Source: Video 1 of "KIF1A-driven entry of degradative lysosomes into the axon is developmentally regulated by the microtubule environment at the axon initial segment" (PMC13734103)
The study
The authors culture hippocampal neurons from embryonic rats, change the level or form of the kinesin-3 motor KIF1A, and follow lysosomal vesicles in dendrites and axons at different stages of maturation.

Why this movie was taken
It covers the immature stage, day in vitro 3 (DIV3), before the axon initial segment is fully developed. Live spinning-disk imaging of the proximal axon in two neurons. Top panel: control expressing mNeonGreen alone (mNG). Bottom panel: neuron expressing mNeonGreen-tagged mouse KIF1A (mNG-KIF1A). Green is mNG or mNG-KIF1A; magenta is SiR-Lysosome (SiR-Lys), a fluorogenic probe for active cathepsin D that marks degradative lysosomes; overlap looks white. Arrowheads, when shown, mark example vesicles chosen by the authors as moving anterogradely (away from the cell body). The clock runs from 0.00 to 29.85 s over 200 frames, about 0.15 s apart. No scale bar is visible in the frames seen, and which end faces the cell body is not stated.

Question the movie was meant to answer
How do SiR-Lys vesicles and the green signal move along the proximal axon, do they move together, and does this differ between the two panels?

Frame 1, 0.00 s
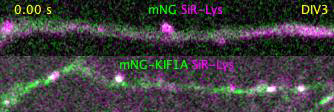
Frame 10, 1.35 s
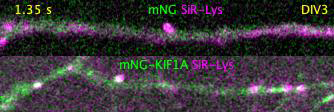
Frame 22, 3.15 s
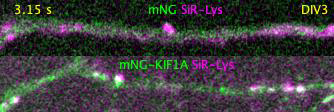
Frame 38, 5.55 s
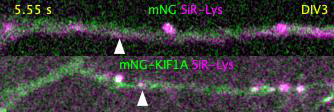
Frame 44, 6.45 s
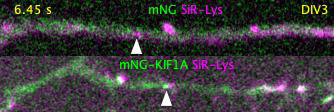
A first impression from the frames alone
The most KIF1A-rich lysosomes are the least mobile; several fast or restarting lysosomes carry little visible KIF1A. Seen: two strongly overlapping lysosomes remain near their sites for 30 s. Lysosomes that overlap KIF1A while stalled or queued look KIF1A-poor once they leave (about 12.3 s and 22.35 s near the bend, about 15 s and 23-24 s beyond the distal row). Known: KIF1A is a plus-end motor, so simple loading predicts the opposite. Inference: excess KIF1A may engage in tug-of-war, bind tracks without productive stepping, or collect at stalled cargo; a subset of KIF1A-poor lysosomes may use kinesin-1 or untagged motor. Counter-evidence: the outward pair at the end keeps both signals while running. Sequential channel capture and passing carriers can also reduce or fake overlap.

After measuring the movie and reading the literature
Parked lysosomes only seem specially rich in KIF1A
Two parked lysosomes in one young axon do carry strong signal for the motor KIF1A, but the apparent rule that moving lysosomes carry less is not supported across 29 tracks once the time gap between the two colour channels is corrected, although a moderate effect could have been missed.

What cannot be settled first: there is one KIF1A neuron at this age, no bleaching experiment, and the parked spots are clipped on the display. My test would have caught a 70% loss of KIF1A at high speed, but not a 50% loss.

The first reader saw that the most KIF1A-rich lysosomes hardly move while runners look magenta, and suggested that excess motor may stall a lysosome. For 2 lysosomes the description is right. Kymographs show one beyond the bend and one at the distal end of the row parked for 30 s, with green-to-SiR ratios of 0.89 and 0.72. Free mNG gives about 0.1 at static lysosomes, so this is not general bleed-through.

The rule drawn from them is not supported. Green trails SiR by 1.25 px plus 0.57 px for each px/frame of speed, a small registration offset plus about half a frame. Methods fit sequential channels. LAMP1-mNG, a membrane marker, shows a similar lag. Still frames therefore make fast vesicles look magenta. Measured where the green should be, the ratio in 29 tracks is unrelated to speed (rho 0.00; uncorrected -0.32; without the two spots +0.37). The bootstrap interval is wide, -0.40 to 0.46. An oscillating bright lysosome has almost no KIF1A.

Loss on leaving is not supported at the named events. The vesicle leaving the bend at 12.3 s was already poor on arrival; the late bright pair keeps its signal. In the distal row a fixed green patch stays in place while a lysosome moves onto it. A merger near frame 107 may be a real separation, but identities are lost.

Evidence against my reading: in this axon 4 of 4 vesicles that both paused and ran had more KIF1A when paused. Elsewhere it is 16 of 30, and overall 20 of 34 (p 0.13). None of 6 other KIF1A panels shows a significant negative relation of ratio to speed, and T258M shows the opposite sign. Raw green does fall with speed in the DIV7 panel, but also in its free-mNG control.

The best account (about 70%, inference) is that KIF1A load varies with no strong link to current motion, and that channel delay, two clipped spots and coincident green made the pattern. Why the two lysosomes are parked is untested. Retention of motor on parked cargo, or a moderate decline with speed, remains possible. The paper, where I could read it, does not report load against motility; Fig. 5a could not be opened.

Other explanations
1) Excess KIF1A stalls lysosomes (tug-of-war or non-productive binding): ~7%. For: two very green parked lysosomes; 4 of 4 pause>run here. Against: no graded relation in 29 tracks; green-poor static lysosomes; 6 static tracks in the DIV3 free-mNG control without tagged motor; not repeated elsewhere (16 of 30). Cause was not testable.
2) KIF1A is retained or collects at parked cargo (consequence, not cause), or a moderate decline with speed is real but below power: ~15%. For: green carriers converge on both sites; 4 of 4. Against: clipping prevents counting gains and losses.
3) Some runners use kinesin-1 or untagged endogenous KIF1A: compatible with the main explanation for the truly green-poor runners (G/S about 0.2); not imaged, untested.
4) The bend spot is a bulge or crossing neurite: ~5%. For: off-axis, faint crossing process, and the control's parked lysosome also sits in an mNG bump. Against: free-mNG static G/S at DIV3 is 0.10, far below 0.89.

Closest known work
Nearest opened: PMC13734103 (source): same movies, KIF1A-lysosome co-movement; it does not compare load with motility. PMC5132087 (opened by keyword): KIF1A-GFP moves with BACE1 both anterogradely and retrogradely in SCG axons (abstract), so motor presence does not fix motion; no stationary-vesicle measurement found. PMC8659337 (opened by keyword): activated UNC-104/KIF1A accumulates on C. elegans processes; not lysosomes. Not opened, abstract only: PMC10662051 (dynein plus kinesin-3 vesicles run, pause and reverse) and PMC7710357 (kinesin-1 and kinesin-3 on Rab6 vesicles). From memory, untested: motors remaining on stationary axonal vesicles. Left as new: nothing established; only two parked KIF1A-positive lysosomes in one neuron.

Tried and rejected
Bleed-through or autofluorescence as general source of the KIF1A signal: rejected with free mNG (median static G/S 0.05-0.14). Duplicate frames: none (smallest frame difference 17.5). Motor shed on departure: not supported at 12.3 and 22.35 s; one merger near frame 107 unresolved. Summed intensity through mergers: impossible because of clipping. Lag fits in free-mNG panels: too few green peaks, discarded. Automatic tracking misses faint tracks and breaks at crossings, so tracks can be fragments of one lysosome. Power test: 70% implanted loss found, 30-50% missed.

